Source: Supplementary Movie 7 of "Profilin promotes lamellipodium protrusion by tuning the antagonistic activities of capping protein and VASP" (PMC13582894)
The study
The authors use CRISPR/Cas9 to remove actin regulators, singly and in combination, from B16-F1 mouse melanoma cells, and examine protrusion, actin networks and migration. Profilin 1 (Pfn1) binds actin monomers; Arp2 is an essential subunit of the Arp2/3 complex, which nucleates branched actin filaments.

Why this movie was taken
It is part of the random migration assays comparing cells lacking Pfn1 with cells lacking both Pfn1 and Arp2. Low-magnification time-lapse phase contrast, with no fluorescent marker. Four panels side by side, labelled from left to right: B16-F1 (wild type), Pfn1-KO#20 (knockout clone 20), Pfn1+Arp2-DKO#15 and Pfn1+Arp2-DKO#20 (two independent double-knockout clones, made by disrupting Arp2 in Pfn1-KO#20). Laminin is the study's usual coating. The printed clock runs from 0 to 600 min over 121 frames, so about 5 min per frame. Scale bar 100 µm.

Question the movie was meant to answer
How do the shape and random movement of individual cells compare among the four cell lines over 10 hours?

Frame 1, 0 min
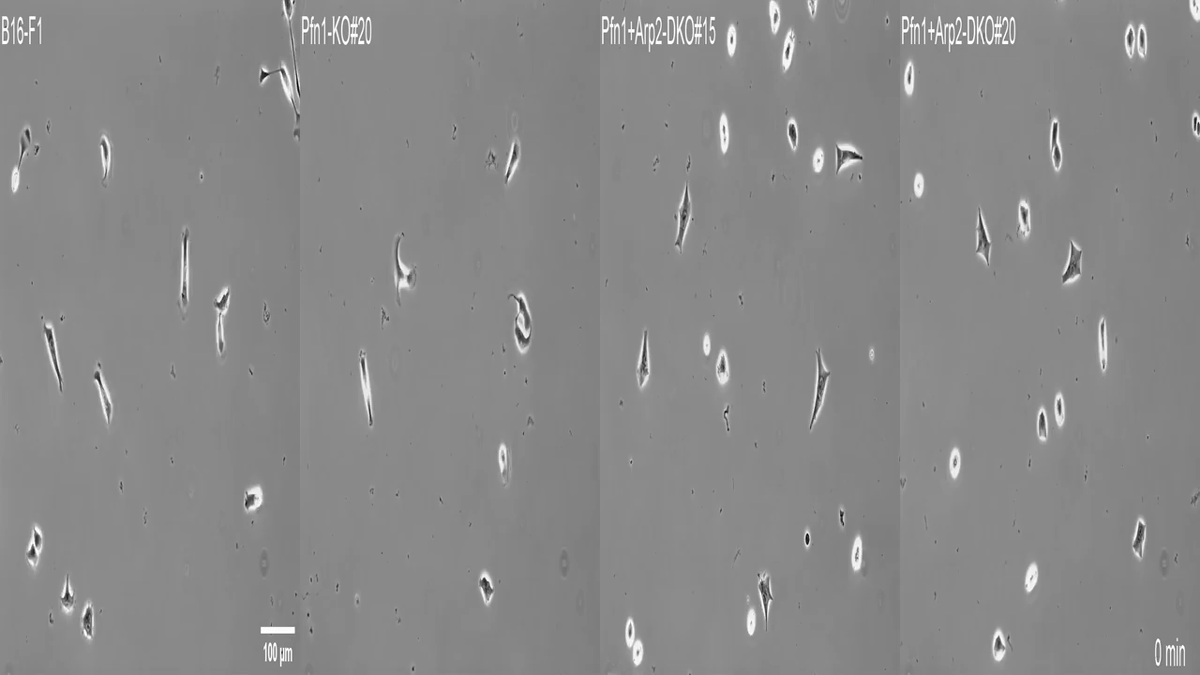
These B16-F1 melanoma cells are set up to crawl individually, probably on laminin, which they grip through integrins. Normally, Rac signalling through WAVE activates Arp2/3 to nucleate branched actin, whose growing filaments push out a flat lamellipodium, while adhesion and myosin contraction provide traction and bring up the rear. Profilin 1 supplies this growth with ATP-actin monomers, particularly through formins and Ena/VASP proteins. Removing Pfn1 therefore tests how well cells move when monomer delivery is impaired; removing Arp2 as well tests whether the remaining movement depends on branched networks.

At time zero, the cells are sparse and mostly separate, so they have room to roam. Wild-type cells are mixed, several drawn out with unequal ends, which suggests polarity, although the horizontally squeezed picture exaggerates lengthwise stretching. Some Pfn1-knockout cells are curved or crescent-like and others slender, so without Pfn1 cells can still spread and take asymmetric shapes. Both double-knockout clones contain many compact, phase-bright cells, meaning thick and poorly spread, beside spindly or angular cells with pointed corners. That probably reflects weak lamellipodial spreading, but mitosis, incomplete attachment or poor health could also round cells. Direction and speed cannot be judged from this frame.

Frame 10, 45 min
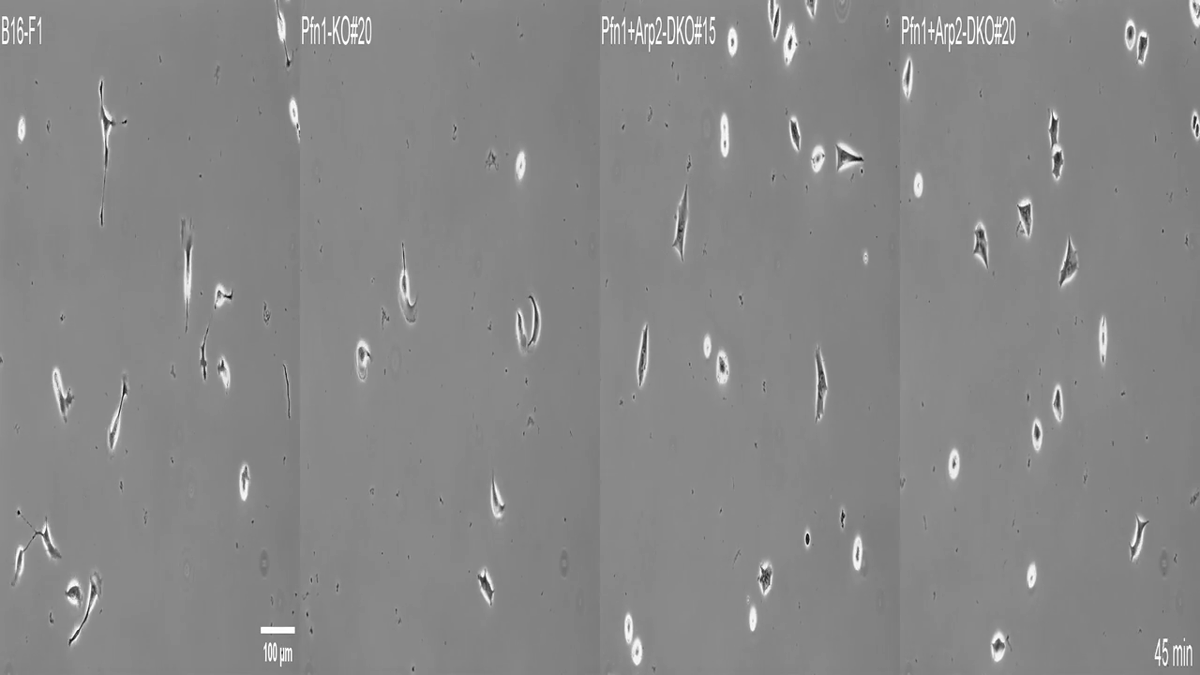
Wild-type cells run the full crawling cycle within these 45 minutes: the front advances while the rear stays stuck, then adhesions release and contraction, probably myosin-driven, pulls the tail in. One shows this clearly, drawing out a thin tail by 10–20 min, losing it by 30 min and ending further along. Another stretches between opposing, branching processes, and a third shifts its flat, dark protrusion from one end to the other, so fronts compete and polarity is labile.

Pfn1-knockout cells still move: one slender cell broadens at one end and retracts the other into a compact body, while others travel behind curved fronts. Branched networks probably still obtain enough monomer, perhaps directly or through another profilin.

Both double-knockout clones mostly stay in place. Their angular cells reshape corners and one withdraws a long point, but such changes yield little displacement, fitting lost Arp2/3-driven protrusion. Many rounded cells stay rounded throughout, making mitosis a less likely general explanation.

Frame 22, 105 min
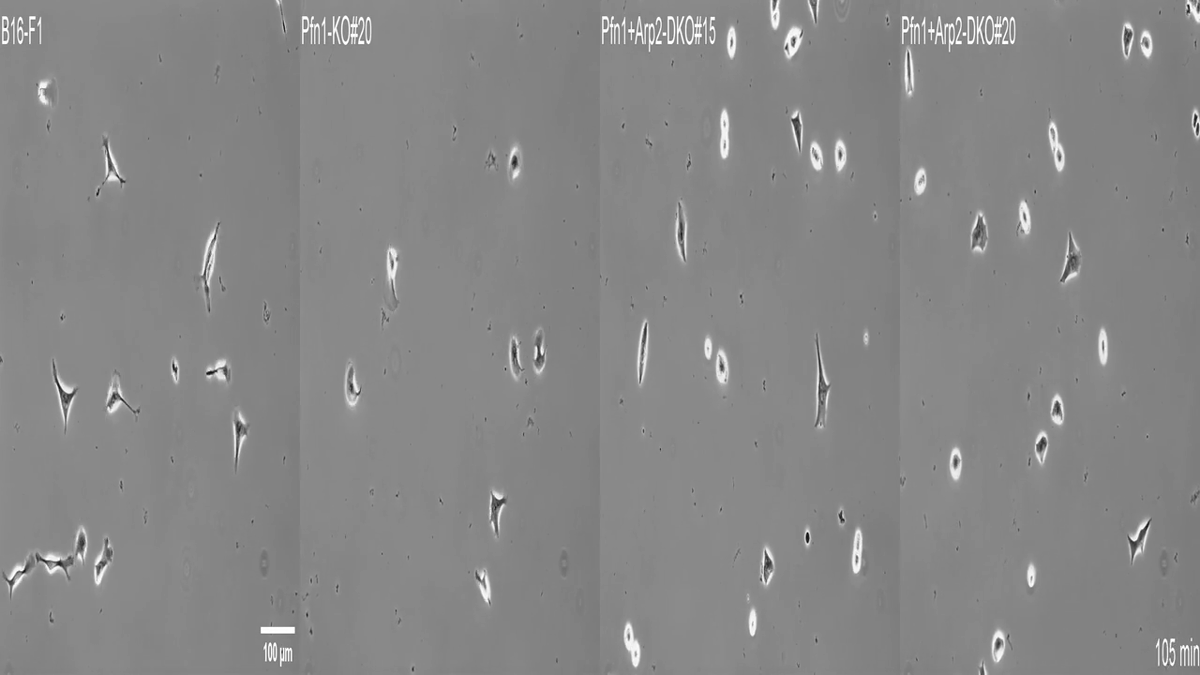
Wild-type cells resolve competing fronts by retraction. One stretches between two opposing ends until about 65 min, then its body travels back from the lower front, trailing a thin, still-anchored process, and by 105 min it is compact with a new sideways protrusion. Adhesion probably holds each end until contraction overcomes it. Two others meet around 85 min and become an elongated pair, so contact also redirects these cells.

Pfn1-knockout cells also repolarise. One loses its original tail, forms another by 75 min, pulls it in and later regrows a flat front where that tail had been, so reversal limits its net travel. A long, curved neighbour shortens and again shows a broad front, supporting persistent branched-network protrusion without Pfn1.

Double-knockout cells remain nearly in place, but one appears to divide. A slender clone 20 cell rounds up by 60 min and by 65–70 min becomes a bright, two-lobed oval, which fits mitotic rounding followed by cytokinesis, although the lobes have not yet respread. An angular cell in each clone also rounds up without visibly splitting, so detachment remains possible there, while another clone 20 cell slowly sends out a long point.

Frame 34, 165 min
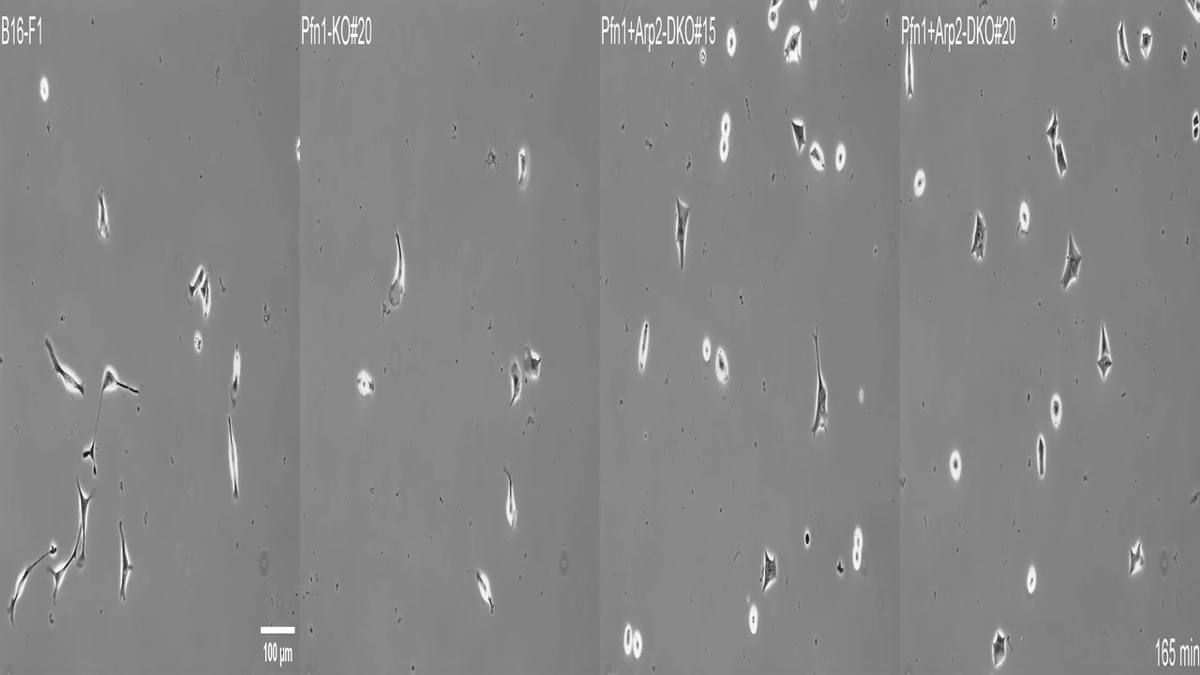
Wild-type protrusion and retraction stay vigorous but poorly coordinated. One cell contracts to a compact body at about 125 min, then sends ends in opposite directions. By 165 min a fine strand joins its body to a distant, branching tip, probably because both ends adhere while the thinning cytoplasm between them is stretched. A small cell touches a neighbour for roughly 40 min before they separate as slender cells, so this contact is transient. A three-pronged cell rounds up and respreads without visibly dividing. In the pair that met at about 85 min, one member rounds by 120–130 min, held by short retraction fibres, and by about 155 min there are three bodies where there were two, so it has probably divided beside its partner.

Among Pfn1-knockout cells, one now carries a broad front opposite a long tail, while another cycles between compact and crescent shapes with modest displacement.

In clone 20, the two-lobed oval flattens from about 125 min and is two abutting, angular cells by 150 min. Cytokinesis and daughter respreading can therefore finish without Pfn1 and Arp2. Other bright, rounded cells there become angular or slender almost on the spot. Spreading without branched networks has also been seen in Arp3-depleted fibroblasts [PMC7882613], but here it yields little travel. Clone 15 changes less.

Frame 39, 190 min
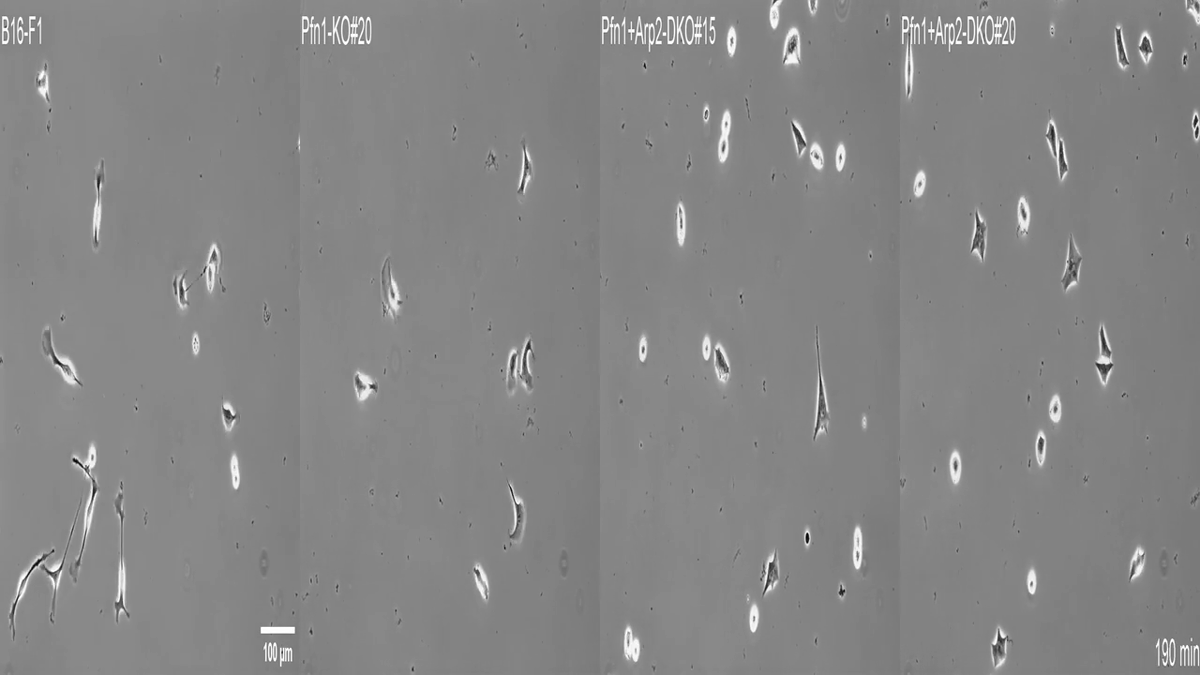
Wild-type cells release stored tension and turn it into travel. The cell with the fine strand loses its side process and upper hold by about 175 min, and its rounded body is then reeled down to the branching tip, which stays anchored and moves little; such rounding on a tether could also be entry into mitosis. The presumed sisters noted earlier move apart behind flat fronts facing away from each other, still joined by a thin strand, with the touching partner left beside one of them. That strengthens the case for recent division with a cytokinetic bridge, though a stretched adhesion tether would look similar. Two slender neighbours also collapse; the upper quickly rebuilds a flat protrusion, while the lower is round by 175 min and two-lobed by 185 min, so it is probably dividing.

The long-tailed Pfn1-knockout cell pulls in its tail within 5–10 min and reforms as a crescent facing sideways. Others take crescent shapes too, so tail release seems coupled to renewed broad protrusion.

In clone 15, an angular cell and a slender one shorten into bright ovals nearly on the spot between about 170 and 190 min. Both lose their corners within 10–20 min and become smooth, which suggests mitotic rounding more than a failed crawling step. Either way, actomyosin contraction probably still works without Pfn1 and Arp2.

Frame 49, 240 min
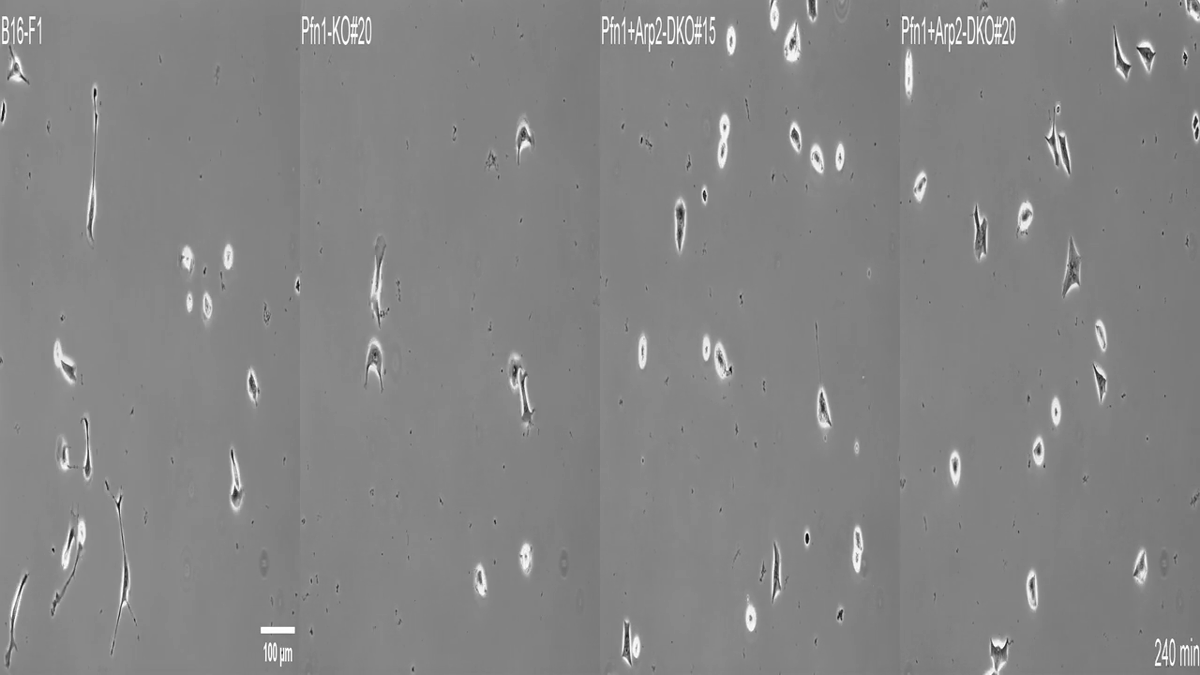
Wild-type cells combine division, separation and renewed polarity. The body reeled to its branching tip becomes two adjoining bodies by about 200 min; these flatten by 225 min and move apart, still joined by a thin strand, making division likely. The lower two-lobed cell respreads from about 220 min as two overlapping daughters, one drawing out a narrow tail and the other broadening at its base. Farther up, the joined sisters lose their strand by about 200 min. By 240 min they, the partner that had been touching them and a small neighbour are all compact, so cells here also round without dividing.

Two Pfn1-knockout cells rebuild convex fronts with trailing points after compacting and advance modestly, while another crescent collapses into a round body. Their protrusive polarity is thus renewable but short-lived.

In clone 15, the cell with the long point reels it in, largely by 210 min, but its body stays put: contraction works, yet its retraction produces little travel. The two rounded cells elongate into ovals with two dark centres, one by 195–205 min and the other by 210–220 min, and the first flattens by 235 min, so both are probably dividing. In clone 20, the two daughters part by 225 min with little displacement.

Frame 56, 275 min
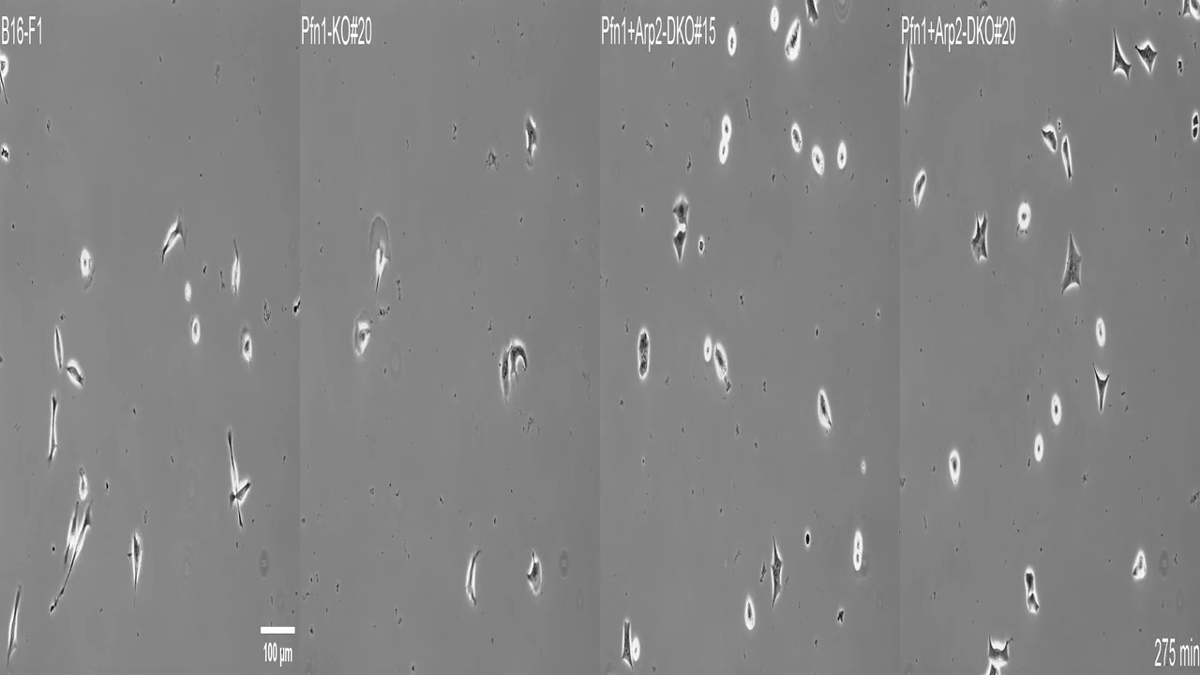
Wild-type cells again turn stretch into repositioning. The longest cell loses its far upper process by 260 min and gathers into a round body near its lower end; lower down, a cell with a distant branched tip likewise collapses toward its lower body. Another draws out a tail by 260 min, then retracts it and shifts the opposite way. Two of the four compact cells respread and move apart, while the smallest stays round, so that rounding was partly a reversible pause. The overlapping lower daughters spread across each other without yet parting.

Pfn1-knockout cells give their clearest evidence so far of lamellipodial protrusion: one expands a broad, thin fan opposite a narrowing tail, probably a branched-actin network growing despite reduced monomer delivery. Two rounded cells respread as crescents, and another compacts at 270 min and rebuilds a front within about 5 min.

Division proceeds in both double knockouts. In clone 15, the first oval is two angular sisters by 250–255 min and the second shows a boundary by 275 min, roughly an hour after each pinched. In clone 20, another oval resolves into two joined bodies by about 270 min. Respreading thus works without Arp2, but slowly and with pointed corners: neither clone builds a comparable fan, consistent with Arp2/3 being needed for one.

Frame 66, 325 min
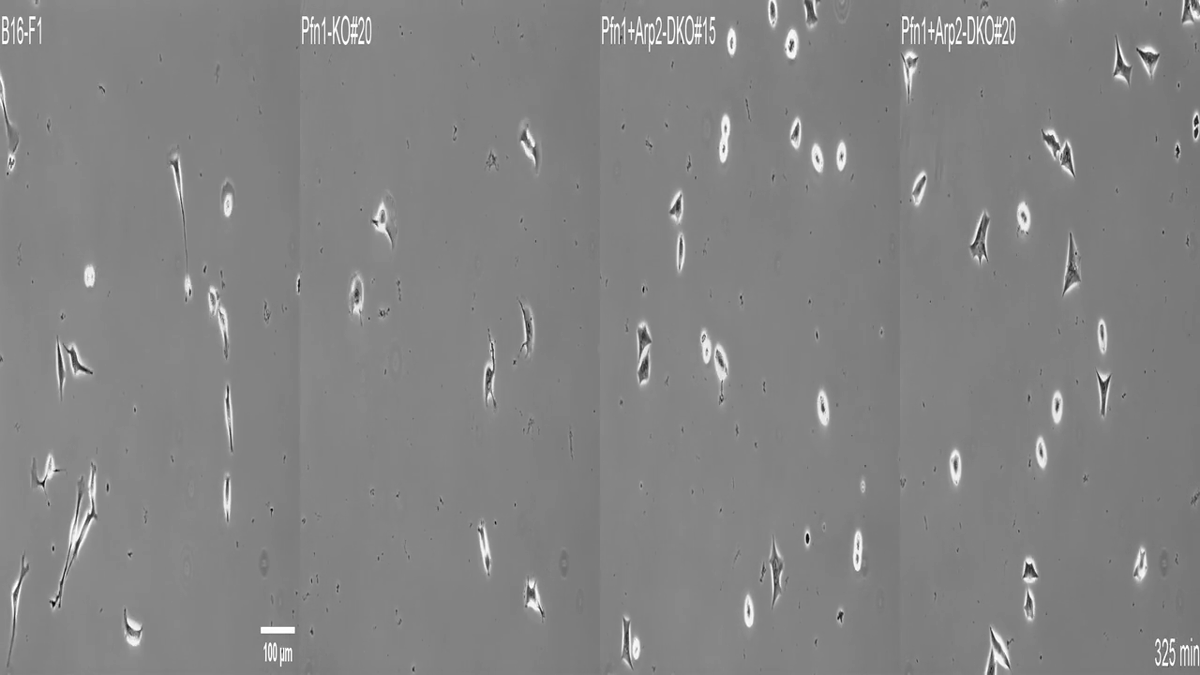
Wild-type cells convert traction into travel. One pulls upward from its lower end by 300 min and draws out a long, hair-thin tail to a small rounded cell that barely moves, probably by adhesion, though a cell-cell tether is possible. Another bridges to its upper neighbour at 285–290 min; by 300 min the strand is gone and its branched body lies further away. The overlapping lower daughters finally part by 295–300 min, over 100 min after cleavage, leaving a slender cell above a compact one. Elsewhere a cell rounds by 310–315 min and begins to pinch in two at 325 min.

Pfn1-knockout fronts are again short-lived. The broad fan shrinks, while its neighbour spreads a crescent, rounds at about 310 min and partly respreads. A long arc splits into two slender cells by 310 min without obvious prior rounding, favouring separation of touching cells.

Sister pairs separate slightly in both double-knockout clones, by about 305 min, and clone 15's second pair becomes two clearly bounded, angular cells. All stay close together, so division spaces these cells but they crawl too little to disperse.

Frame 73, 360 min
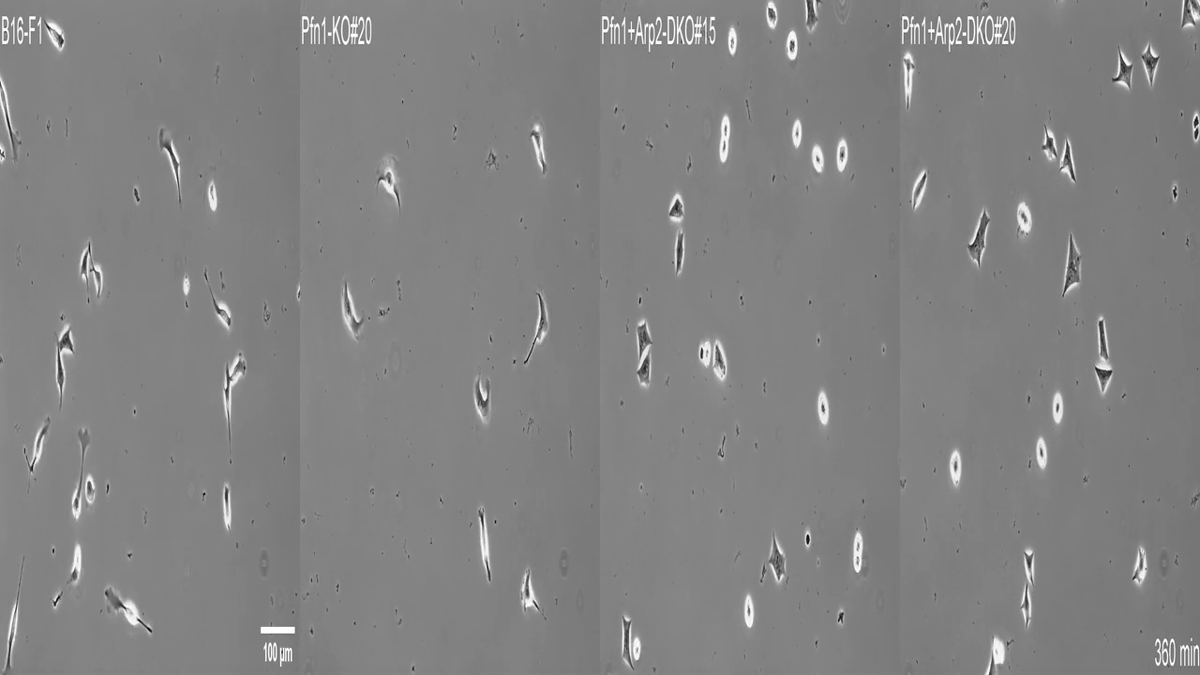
A wild-type cell now completes a clear division: the rounded cell is pinched in two by 330 min, its mirror-image daughters flatten side by side by 345 min, and they send out separate protrusions by 360 min. Rounding, splitting and symmetric respreading within about 30 min fit cytokinesis better than separation of overlapping cells. The cell with the hair-thin tail loses its hold on the small round neighbour between 340 and 350 min and shortens behind a broad front; the neighbour stays put. The tangled lower group resolves into separate cells, and a crescent lengthens behind a flat front.

Pfn1-knockout cells keep migrating: one advances about a body length behind a broad front, trailing a point. Two touch through thin processes around 340 min, then part, one lengthening into an arc and the other compacting into a crescent.

Double-knockout cells mostly change shape in place. In clone 20, an oval daughter spreads to meet its angular sister again and another cell rounds up. In clone 15, one cell becomes angular. Adhesion and contraction therefore persist without sustained travel.

